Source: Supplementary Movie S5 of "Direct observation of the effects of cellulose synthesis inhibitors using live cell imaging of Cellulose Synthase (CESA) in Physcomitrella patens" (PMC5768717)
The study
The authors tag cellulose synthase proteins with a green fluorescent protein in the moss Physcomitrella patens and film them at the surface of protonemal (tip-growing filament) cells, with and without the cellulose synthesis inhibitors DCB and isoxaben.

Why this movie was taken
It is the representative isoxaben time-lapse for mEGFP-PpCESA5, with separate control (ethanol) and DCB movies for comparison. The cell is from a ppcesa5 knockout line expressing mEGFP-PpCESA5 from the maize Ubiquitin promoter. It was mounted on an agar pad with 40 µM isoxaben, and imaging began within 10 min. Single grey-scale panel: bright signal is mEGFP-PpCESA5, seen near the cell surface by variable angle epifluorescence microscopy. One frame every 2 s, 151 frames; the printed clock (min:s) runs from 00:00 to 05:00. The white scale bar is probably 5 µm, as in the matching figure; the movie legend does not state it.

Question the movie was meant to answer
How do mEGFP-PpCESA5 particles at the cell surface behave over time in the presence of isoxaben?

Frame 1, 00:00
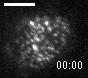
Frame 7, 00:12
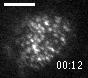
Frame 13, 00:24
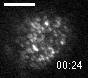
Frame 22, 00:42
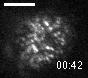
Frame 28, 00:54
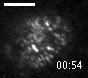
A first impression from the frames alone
Residual, undirected creep of surface CESAs lies between control and DCB behaviour. Frames: small puncta persist to 05:00 without clearing. Earlier tracking in the notes gives a median of about 60–85 nm/min here, against 160–205 in ethanol and 25–30 in DCB. Established: Arabidopsis clears CESAs from the membrane in isoxaben, while DCB tends to stall them. Inference: moss may uncouple slowing from removal. The intermediate median may hide two populations, stalled and still synthesizing, or just tracking noise from crowding and flicker.

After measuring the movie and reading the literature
Isoxaben moss CESA spots: slow, persistent, partly replaced
In isoxaben the cellulose-making spots of this moss cell stay at the surface and nearly stop travelling, as the paper already reports; in this one cell (1 of 1 for CESA5), much of the apparent slow 'creep' can be reproduced by near-stationary spots fading and being replaced, although some real slow wandering is not excluded.

Cellulose synthase complexes normally travel along the plasma membrane as they spin out cellulose. The first reader saw that in isoxaben they neither leave the membrane nor stop quite as completely as in DCB, and suggested slow undirected creep.

The measurement stands, in one CESA5 cell per treatment. My tracker gives medians of 65 nm/min in isoxaben, 178 in ethanol and 26 in DCB. Isoxaben motion has no heading: successive steps are uncorrelated, while control steps are aligned. Puncta number hardly changes (45 to 43). Track drift is near zero, and brightness and sharpness do not fall. Simulated 262 nm/min motion is recovered correctly.

The creep reading is only partly supported. After 240 s, 57% of sites have lost most of their contrast, against 4% in DCB. Walking can empty a site too, as the control shows, but S5 kymographs show upright streaks that start and stop rather than slants. When stationary spots vanish and neighbours appear, a tracker steps between them and reports slow random movement. Simulated immobile spots with about 180 s turnover reproduce the median and near-linear mean squared displacement, and real DCB pixels with patches exchanged every 150 s reach 55 nm/min though nothing in them travels.

Several results go against pure replacement. No single exchange rate fits both speed and image correlation; short displacements are underestimated; one half of the patch broadens in spatial correlation. Replacement plus a slow wander of 20-40 nm²/s fits best, so some true creep may exist. Noise alone and a stalled-plus-active mixture fit worse.

The paper already contains the main point. Figure 4 gives 262, 36 and 18 nm/min for control, isoxaben and DCB, shows a small fast isoxaben tail, and reports unchanged density; the contrast with Arabidopsis clearing is its conclusion. Its hand-followed isoxaben mean is about half my median, consistent with automatic linking inflating speed, although it pools eight time-lapses. For CESA8 the order is absent in the paper (42 against 47) and unclear in my tracks. The Brachypodium study likewise notes tracking giving higher DCB speeds than kymographs.

What is left is a turnover contrast: isoxaben may halt travel while exchange continues, and DCB may lock complexes. It is seen in one CESA5 pair and not in the one CESA8 pair (47% against 44% lost). Its cause is untested: trafficking, compartments beneath the membrane and local axial movement all remain. Fixed cells and site lifetimes across the authors' eight time-lapses per drug would settle it.

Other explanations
1. Genuine slow diffusive creep (D about 40-80 nm²/s) as the main cause: about 25%. For: D=80 gives medians 64-91 and MSD 31,900/52,700, with peak broadening like the real one; its long-track speed (55, lower quartile 31) is nearer the real 45 and 29 than synthetic turnover alone. Against: its 60-s displacement quartile (70) and median (113) overshoot the real 46 and 83, its upper tail is short (218 against 251), its image correlation stays too high (0.83 against 0.72 at 120 s), and the kymographs show in-place starts and stops.
2. Every particle creeping in a straight line: about 2%. Step cosine 0.05; directed-65 simulation gives MSD 9,400 at 60 s, not 27,000.
3. Two populations, stalled plus still synthesising: about 8% as main cause; a minor fast component is plausible, since Fig 4d shows a small isoxaben bump near 250-290 nm/min and S5 has a few tracks at 200-500. Pixel mixtures need about 50% control to reach the median, then overshoot: 26-30% >150, 120-s MSD 60,600-68,600.
4. Pixel noise alone: about 3%. Strong noise on DCB crops lifts the median to 43-52 but MSD stays nearly flat.
5. Drift or focus change alone: about 2%. Track drift near zero, brightness steady, sharpness not falling. Local tilt or axial movement is not excluded.

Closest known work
PMC5768717 (source; opened): nearest. Same movie, same CESA5 ordering, same persistence. Left as new: only the linear, undirected MSD and the site-replacement measurement, in one cell.
PMC5678151 (Brachypodium CESA motility; opened as passages): DCB lowers but does not abolish tracked speed (about 50% in Brachypodium, 35% in Arabidopsis), and tracking apparently reports higher speeds than kymographs for DCB-treated material. Similar residual tracked speed, different drug and species; no turnover explanation seen in those passages. Its reference list also contains a study on lifetime of plasma membrane CESA in Arabidopsis, so surface lifetime is not a new quantity.
PMC11641006 (moss CSLD; opened as passages): isoxaben inhibits CESAs but not CSLDs; no isoxaben CESA dynamics in those passages.
PMC6118223 (isoxaben resistance alleles): abstract only; genetics.
PMC3668066: requested, not available.
Eight searches of the open collection found no moss isoxaben turnover measurement; this does not cover closed papers.

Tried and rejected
Added noise on DCB crops: raises the median, MSD stays nearly flat. DCB + control pixel mixtures: wrong tail and MSD when the median matches. Track-free spatial correlation: DCB peak stable; in one half of the S5 patch the isoxaben peak mainly loses height (width 102 to 120 thousand nm² by 120 s), but in the other half it broadens strongly (108 to 183) with fits unreliable later, which does not support pure replacement there. Drift correction: no effect in S5. Speed against brightness: rho -0.11, no bright/dim split. CESA8 replication of turnover: negative. S6 block shifts and S7 last block were unreliable and not used; the S8 mask has a spur towards the scale bar and only 26 tracks. Synthetic 262 nm/min motion recovered at 254-262.

